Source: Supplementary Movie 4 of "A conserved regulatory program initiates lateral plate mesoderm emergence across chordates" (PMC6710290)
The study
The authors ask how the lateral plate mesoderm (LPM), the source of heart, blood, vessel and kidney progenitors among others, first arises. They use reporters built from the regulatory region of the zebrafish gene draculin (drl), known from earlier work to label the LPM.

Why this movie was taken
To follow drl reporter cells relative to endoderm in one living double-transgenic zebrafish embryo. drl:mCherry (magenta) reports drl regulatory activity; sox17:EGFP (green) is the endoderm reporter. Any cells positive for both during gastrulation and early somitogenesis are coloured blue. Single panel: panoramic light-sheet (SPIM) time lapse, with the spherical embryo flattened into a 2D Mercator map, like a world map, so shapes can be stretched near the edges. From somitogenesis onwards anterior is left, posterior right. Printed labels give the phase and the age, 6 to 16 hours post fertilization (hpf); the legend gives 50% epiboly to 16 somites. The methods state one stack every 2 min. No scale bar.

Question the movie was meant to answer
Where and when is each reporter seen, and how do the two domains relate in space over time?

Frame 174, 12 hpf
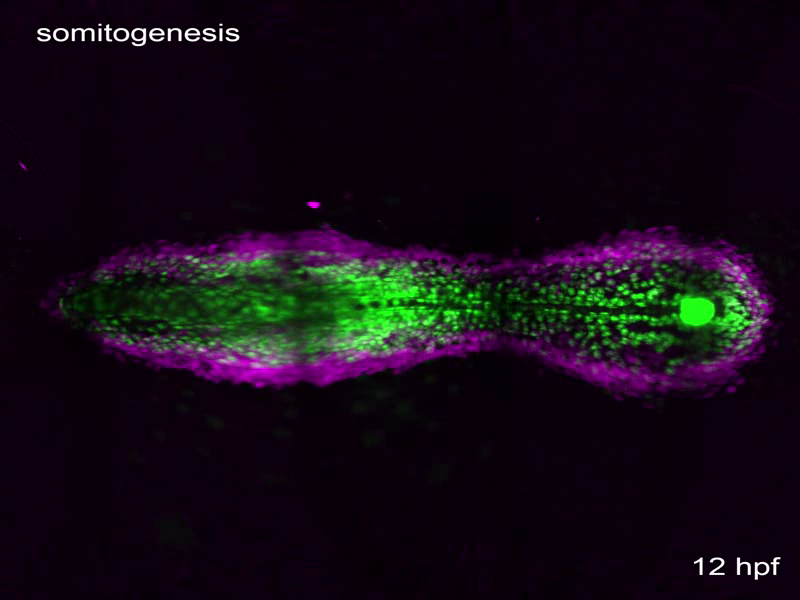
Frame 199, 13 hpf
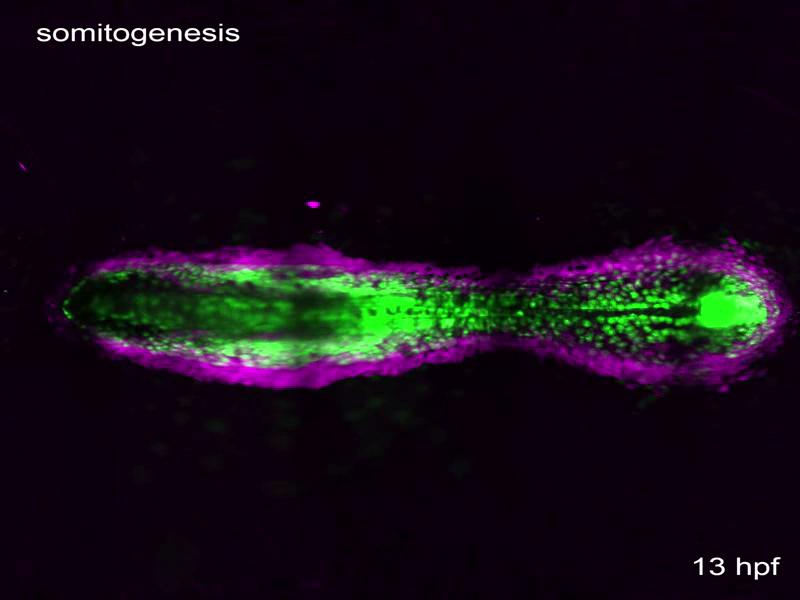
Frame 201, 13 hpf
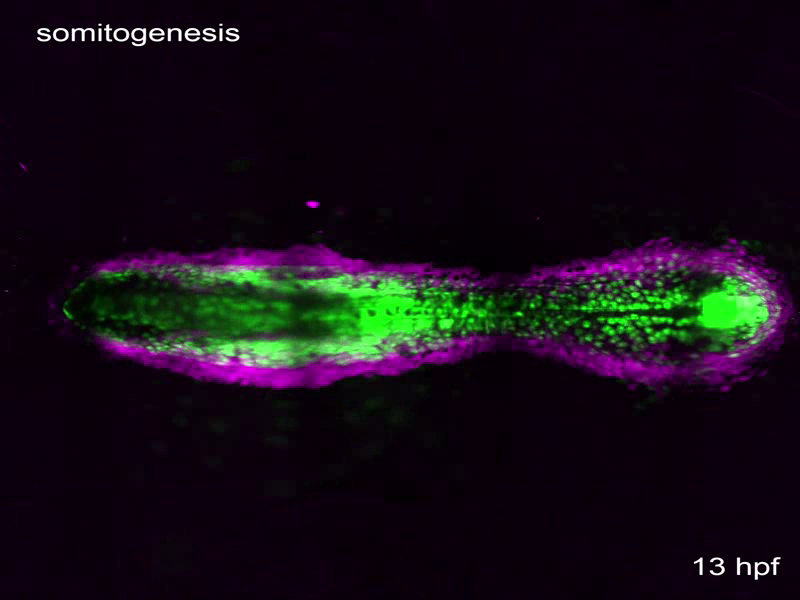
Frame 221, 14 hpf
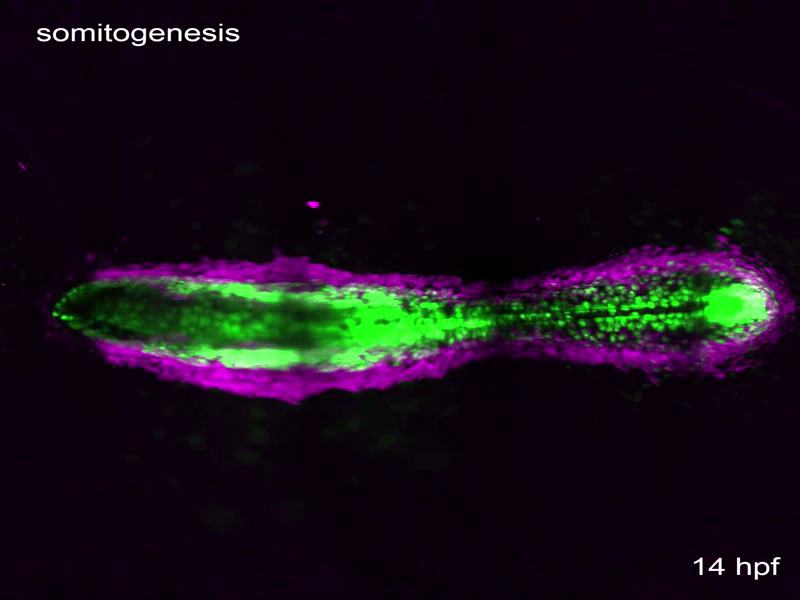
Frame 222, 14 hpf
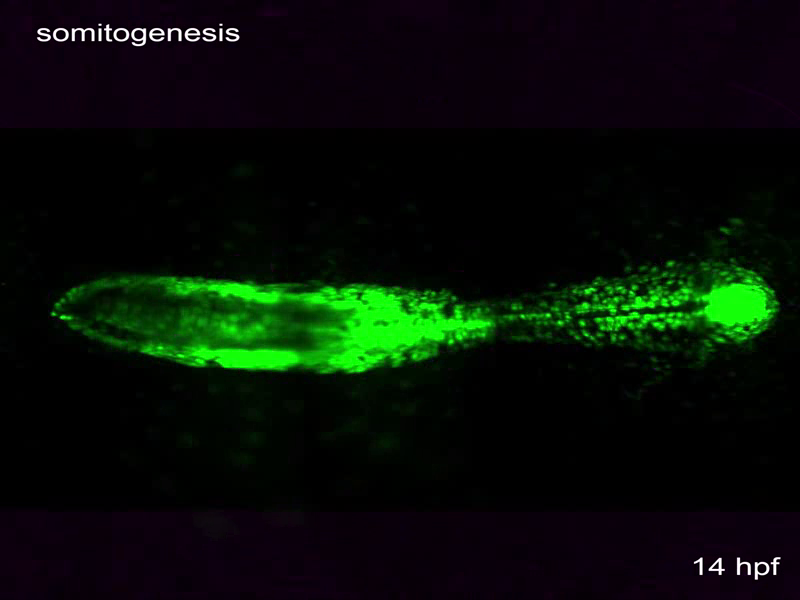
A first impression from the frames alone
The midline endoderm gap appears to close as a row of holes, not as a uniform seam. Seen: in the close-ups the continuous dark midline stripe of 10-11 hpf breaks at about 12-13 hpf into a row of small dark spots with sox17:EGFP between them. The spots mostly disappear as the trunk mass fills. Inference: endoderm cells may bridge the midline at intervals, leaving temporary windows beneath the notochord, and might use a repeated tissue landmark. The spots could also be unlabelled midline cells such as hypochord, or signal gaps left by saturation. The notes describe only a thinning stripe and shrinking gaps.

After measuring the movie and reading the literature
Fish gut midline gap breaks into holes
In one live zebrafish embryo, the dark gap between the left and right halves of the future gut breaks up into a row of small, irregularly spaced holes that drift with the tissue, two of them staying visible for well over an hour; what crosses between the holes is not proven.

What could not be tested comes first. This is one embryo in a flat map projection, without membranes, depth or a notochord marker, and no other movie covers the stage. So the pattern is shown, and the identity of what crosses the midline is inferred.

The left and right halves of the trunk endoderm approach the dorsal midline during early somite stages. In this embryo the sox17:EGFP-free stripe is continuous at about 11 hpf but does not narrow away evenly. From about frames 153 to 189 bright, cell-sized patches cross it at scattered sites and turn it into a row of dark holes. The first reader's observation is right, with onset about 20-40 minutes earlier than given.

The holes drift with the sheet and are concentrated on the midline. Two of them have bright patches on both sides for roughly 100 minutes. Most were not seen to fill: 4 of 11 dark traces end at flank brightness and 7 end below it. When the first crossings form, few pixels are clipped; by frame 206 about half of the trunk box is, so late fading is partly glow.

Only two crossings were profiled. At x~388, signal continuous with the upper flank at frame 156 reaches across by about frame 164 while a hole beside it stays dark. The other brightens without a clear side of origin. One of two is thin support for cells arriving from the flank, which I put at about 55%.

Anterior patches come first, so there is a front-to-back trend, but posterior patches at x~420 and 442 appear before one at x~404. This is not a strict zip in this embryo.

The suggested landmark is not supported. Spacing is irregular, 11-16 px on average. Flanking endoderm repeats every 20-24 px, but holes sit no closer to those bands than chance in 4 of 4 frames; an anticorrelation at two of six frames was borderline.

The main rival is reporter signal in notochord cells, reported for one sox17:GFP line; the line used here was not found.

Fig. 2 of the source ends at 5 somites with the stripe continuous, and the passages read do not mention this. The nearest opened paper, PMC5450312, says the stripes do not touch until 11 somites, 14.5 hpf; a preprint says gaps in the sheet close soon after gastrulation. What is left as new is the row of holes and its early timing, in one embryo. It is a modest detail of a known process.

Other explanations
1) Mosaic reporter signal in another midline tissue, chiefly notochord, projected onto the gap. A preprint reports that Tg(sox17:GFP)s870 also lights notochord cells, more after gastrulation (PMC13344959); I did not find which allele this movie used. Against: the one well-resolved patch grows in from a flank. The remaining patches are not excluded. About 25%. 
2) Unlabelled midline cells (for example hypochord) occupying the holes, so they are filled rather than open. Compatible with the crossing explanation; untestable here. 
3) Saturation, glow or compression creating apparent bridges. Against for onset: 4-8% of the trunk box is clipped at frames 150-166, and features drift with tissue. For: the weak first patch (x~367, maximum 0.76) and the fading of holes after about frame 200 could be glow. About 10% for the origin of the row. 
4) Continuous zipping from one end. For: the overall front-to-back trend. Against: separate gaps persist together and later ones are subdivided. About 10%. 
5) Segment-locked crossings, a question separate from what crosses. For: borderline anticorrelation with the flank bands at frames 186 and 190. Against: a check. About 10%.

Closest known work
Nearest: PMC5450312 (passages and one section opened). sox17:EGFP trunk endoderm as two stripes narrowing from 3 to 18 somites; it states that the two stripes do not contact each other or leave the monolayer until 11 somites (14.5 hpf). Same: reporter, tissue, midline meeting. Differs: here signal crosses in places from about 11.5-12 hpf, and the passages I read describe no row of holes. 
PMC13344959, a preprint (passages opened): a simple epithelial sheet forms shortly after gastrulation and gaps within the sheet close over the following two hours. Same: gap closing at about this age. Differs: midline stripe geometry not described in the passages read; also reports notochord reporter expression. 
PMC8863375 (passages opened): a later, dorsoventral gap between notochord/hypochord and endoderm; a different event. 
Left as new: the row-of-holes pattern and its early timing in one embryo. PMC3731668 was not available; Mizoguchi 2008 was not opened, so either could already show it.

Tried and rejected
Rejected: fixed-pattern or codec artefact (features drift); repeated or spliced frames in 121-245; saturation as the cause of onset; regular spacing (CV 0.29-0.39). 
Went against or limited my reading: 7 of 11 dark traces end below flank brightness, so filling was mostly not seen; 1 of 2 profiled crossings has no clear flank origin; the earliest crossing is weak; the overall order is front-to-back; x~454 and 470 exceed 0.7 from frames 158 and 150, where the stripe was never clean, so they say nothing about closure. 
Locking to flank bands: borderline anticorrelation at frames 186 and 190 (-0.40 and -0.39 against null 0.38 and 0.36), absent at frames 178, 198, 206 and 214, and the position test is negative. The same method detects a flank repeat of about 20-24 px; that may be somite-related but no marker tests it, and a fixed dark seam near x~500 spoils part of it. 
A check's crop missed the midline and was discarded. Red channel: only compression blocks at the holes.

